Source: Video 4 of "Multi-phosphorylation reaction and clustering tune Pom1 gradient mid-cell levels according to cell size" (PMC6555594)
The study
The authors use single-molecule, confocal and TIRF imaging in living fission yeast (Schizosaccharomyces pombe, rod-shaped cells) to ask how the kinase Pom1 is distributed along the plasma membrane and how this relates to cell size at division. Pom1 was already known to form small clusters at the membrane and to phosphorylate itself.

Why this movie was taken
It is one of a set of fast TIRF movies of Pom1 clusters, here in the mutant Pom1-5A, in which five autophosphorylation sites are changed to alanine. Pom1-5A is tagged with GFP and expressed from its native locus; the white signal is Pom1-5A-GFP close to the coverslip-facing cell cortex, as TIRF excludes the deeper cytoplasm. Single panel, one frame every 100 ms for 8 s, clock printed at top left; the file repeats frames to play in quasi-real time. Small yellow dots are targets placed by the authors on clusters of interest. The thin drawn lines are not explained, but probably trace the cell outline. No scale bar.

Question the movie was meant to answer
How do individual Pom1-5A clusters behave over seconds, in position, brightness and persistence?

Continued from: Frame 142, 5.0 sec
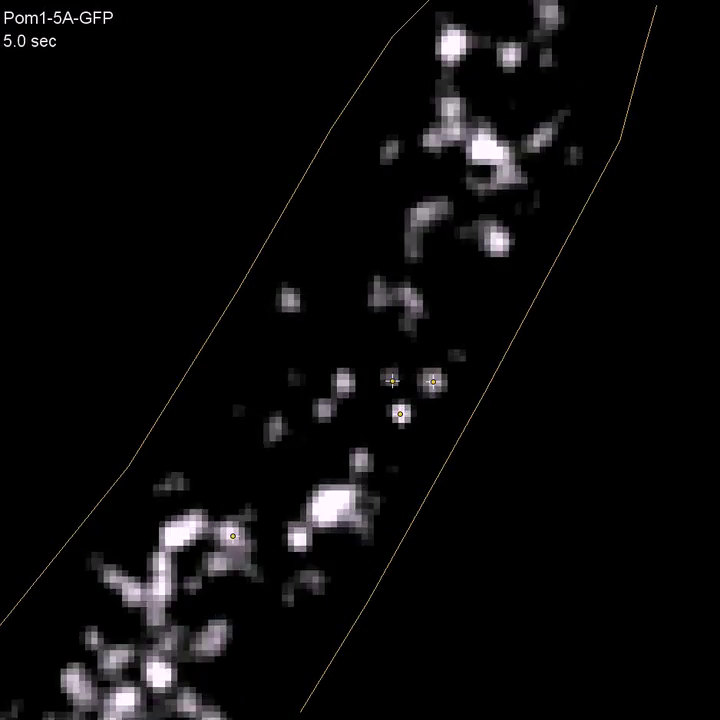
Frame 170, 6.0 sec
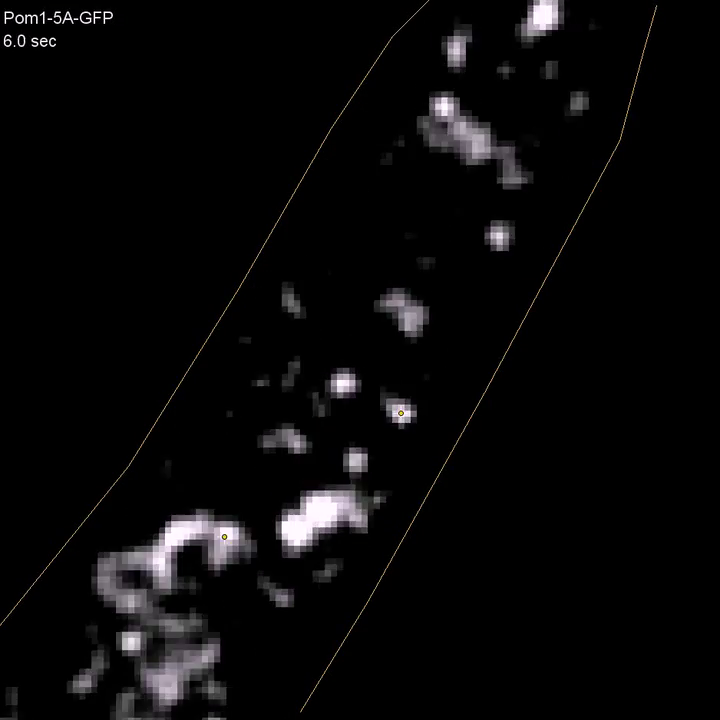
Pom1-5A probably leaves the two neighbouring marked sites in the sparse region. Both are bright at 5.1 s, then they dim out of step: first the one nearer the cell side at 5.3 s, then its partner from 5.5 s as the first rebounds. Both are faint at 5.8 s and undetected at 6.0 s. Their independent fading supports two separate clusters rather than one fused bar, although sites here have refilled before. The marked cluster beside them stays bright, so a shared drop in focus or uniform bleaching is a poor explanation.

Other sites turn over too. Beyond the sparse region, one compact cluster peaks at 5.3 s and is absent from 5.6 s, while another farther out holds a gain from 5.5 s. Near the dense end, compact clusters loosen into a dim mesh by 6.0 s, as dispersal along the membrane would produce.

The fifth cluster's weakening was temporary. The large patch joins its small bright neighbour, and both keep strong signal, so local recruitment or exchange probably sustains these accumulations.

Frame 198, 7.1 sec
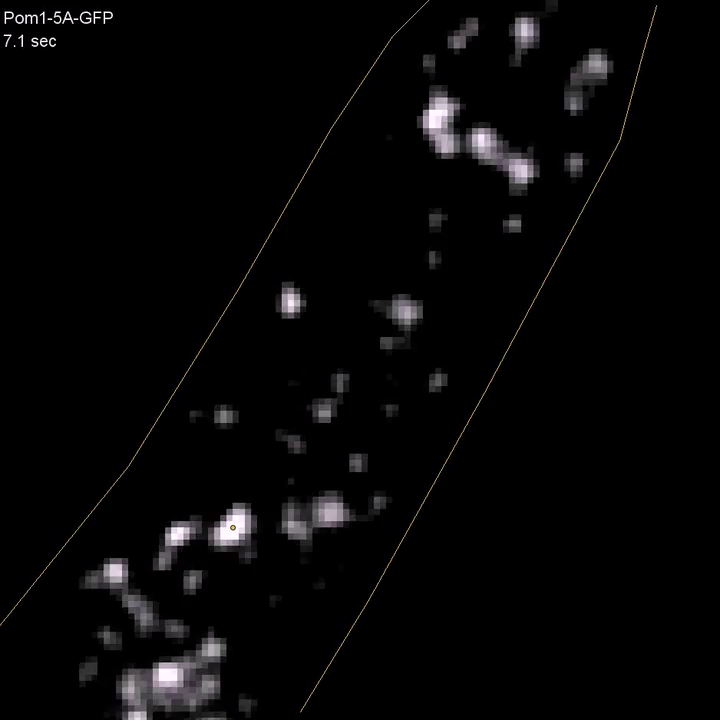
Pom1-5A drains from the large patch, which I had called a sustained accumulation. It stays intense to 6.3 s, opens into a dimmer core with side spots by 6.5 s, and is two weak clusters by 7.1 s, so dense patches also turn over, by detachment or spreading into the surrounding membrane. Next to it, the fifth cluster brightens at 6.2 s and stays strong as it compacts, while the arch joined to it breaks into separate spots. Its persistence argues against a uniform focus change or bleaching, though some bleaching could contribute.

In the sparse region, the last separately marked cluster nearly vanishes at 6.4 s, brightens again by 6.6 s and stretches toward the vacated neighbouring site. By 6.9 s the bright spot and target sit about one cluster width that way, and both are gone at 7.0 s. Kinase may have moved laterally here, but faint signal already lay at the second site from 6.2 s, so one site fading as its neighbour fills is equally likely. Near the opposite cell side, the first marked site there, filled and emptied several times, becomes compact again by 6.5 s and is bright from 6.7 to 7.1 s, as repeated local recruitment would produce. The far patch fades around 6.7-6.8 s and regains signal in place, so its loss was temporary.

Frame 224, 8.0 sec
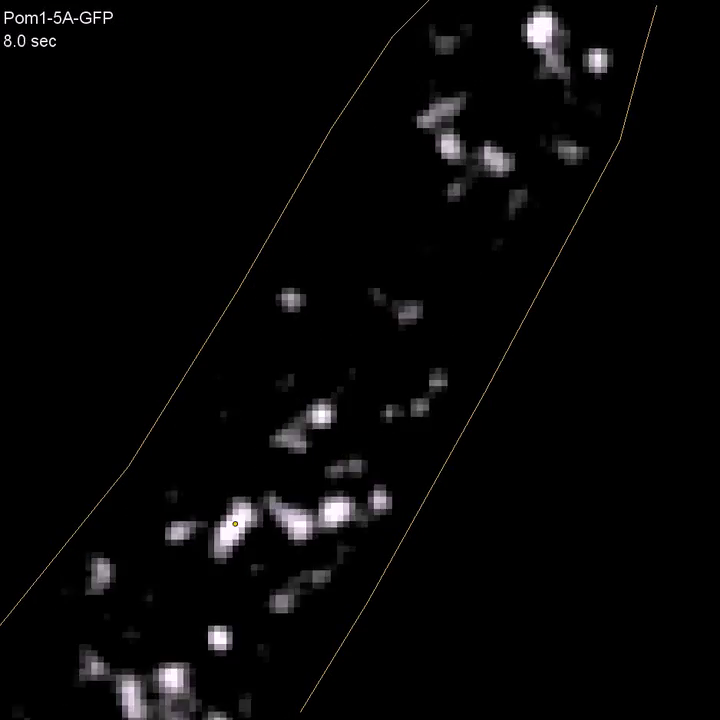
Pom1-5A reloads the site of the large patch, which I had described as draining: its two weak remnants brighten out of step from 7.5 s and are both strong by 8.0 s. Residual kinase probably seeded new binding there, from the cytoplasm or the surrounding membrane. The far patch goes the opposite way at its inner side, where bright clusters dim and fragment after 7.3 s, while a cluster just beyond them strengthens from 7.5 s and becomes intense by 7.8 s. Lateral transfer is possible, but no moving cluster shows it.

Near the dense end, a meshwork thins to separate spots by 7.8 s and only partly refills, probably through dispersal or detachment. The fifth cluster dims at 7.8 s but recovers in place while its neighbours stay bright, so uniform bleaching or defocus is unlikely.

Over 8 s, Pom1-5A sites mostly hold position while their kinase content seems to fluctuate, and some last far longer than others. Without wild type here, the mutations' effect on lifetime cannot be judged.

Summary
Pom1 cycles between cytoplasm and membrane. From other work, dephosphorylation near the poles lets it bind the membrane, and autophosphorylation promotes its release (PMC4547846). Pom1-5A lacks five autophosphorylation sites, so its release should be slowed.

At 0.0 s the mutant kinase fills broad patches on either side of a sparser zone. By 0.7 s these resolve into closely packed clusters, which flicker within 100-200 ms but mostly hold position. Over seconds, sites gain and lose kinase out of step: the neighbouring marked pair is bright at 2.0 s, merged into a bar at 4.5 s and undetected at 6.0 s, while the large patch weakens to two remnants by 7.1 s and brightens again by 8.0 s. The fifth marked cluster occupies its site throughout, with brief dips.

The displayed signal falls to about 55-60% of its start by 1.2 s, 30% by 5 s and 17% at 8.0 s. The companion wild-type and Pom1-3A movies also fall, to about a third and a tenth, as shared GFP bleaching would produce. Bleaching therefore probably contributes throughout, and late disappearances are weaker evidence for detachment than early ones.

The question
The movie answers this partly. Position is clearest: there is no cell drift, and the fine pattern of clusters still resembles itself after 1 s (correlation 0.57), 5 s (0.31) and 7 s (about 0.2), against none when displaced along the cell. The main hint of travel is one marked cluster that stretches and shifts by about its own width at 6.6-6.9 s, which filling of a neighbouring site could also explain. Brightness fluctuates strongly, often out of step between neighbours (0.3-0.7 s, 5.1-6.0 s). Persistence varies: the fifth site lasts from 0.0 to 8.0 s, and the adjacent marked pair fades by 6.0 s. Many losses reversed in place, including the pair member that went dark at 1.7 s and was back by 3.0 s, so even several dark frames cannot define a lifetime. Bleaching, crowding and display saturation prevent reliable lifetimes or molecule counts. One wild-type cell with a different density and display does not allow the mutations' effect to be judged.

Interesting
1. Pom1-5A returns to emptied sites. The first marked site near the cell side is empty at 0.9 s, again around 2.7 s and at 3.3-3.7 s, yet refills each time; after 3.9 s it is lit in about 80% of exposures while the membrane around it stays dark. Residual kinase or a membrane scaffold might seed rebinding of molecules or of whole pre-formed clusters (PMC6524964). Confidence is high for the recurrence, low for the cause. Local photobleaching recovery, with a lipid or Tea4 marker, could test it.

2. Clusters sometimes form arches or rings, as in the far patch at 4.5 s and, more lastingly, beside the fifth cluster from about 5.0 to 6.4 s. Pom1 might surround an excluded membrane domain, such as an eisosome or ER contact, though chance packing is plausible. Confidence is low. Two-colour super-resolution imaging with Pil1 or an ER marker would help.

3. Cluster persistence is uneven within one cell: the fifth outlasts its marked peers. Greater size, self-association or local supply could stabilise it. Confidence is moderate for the difference, low for the mechanism. Sparse single-molecule labelling at varied laser power and frame intervals, comparing wild type with Pom1-5A, could separate molecular dwell time from bleaching and cluster lifetime.

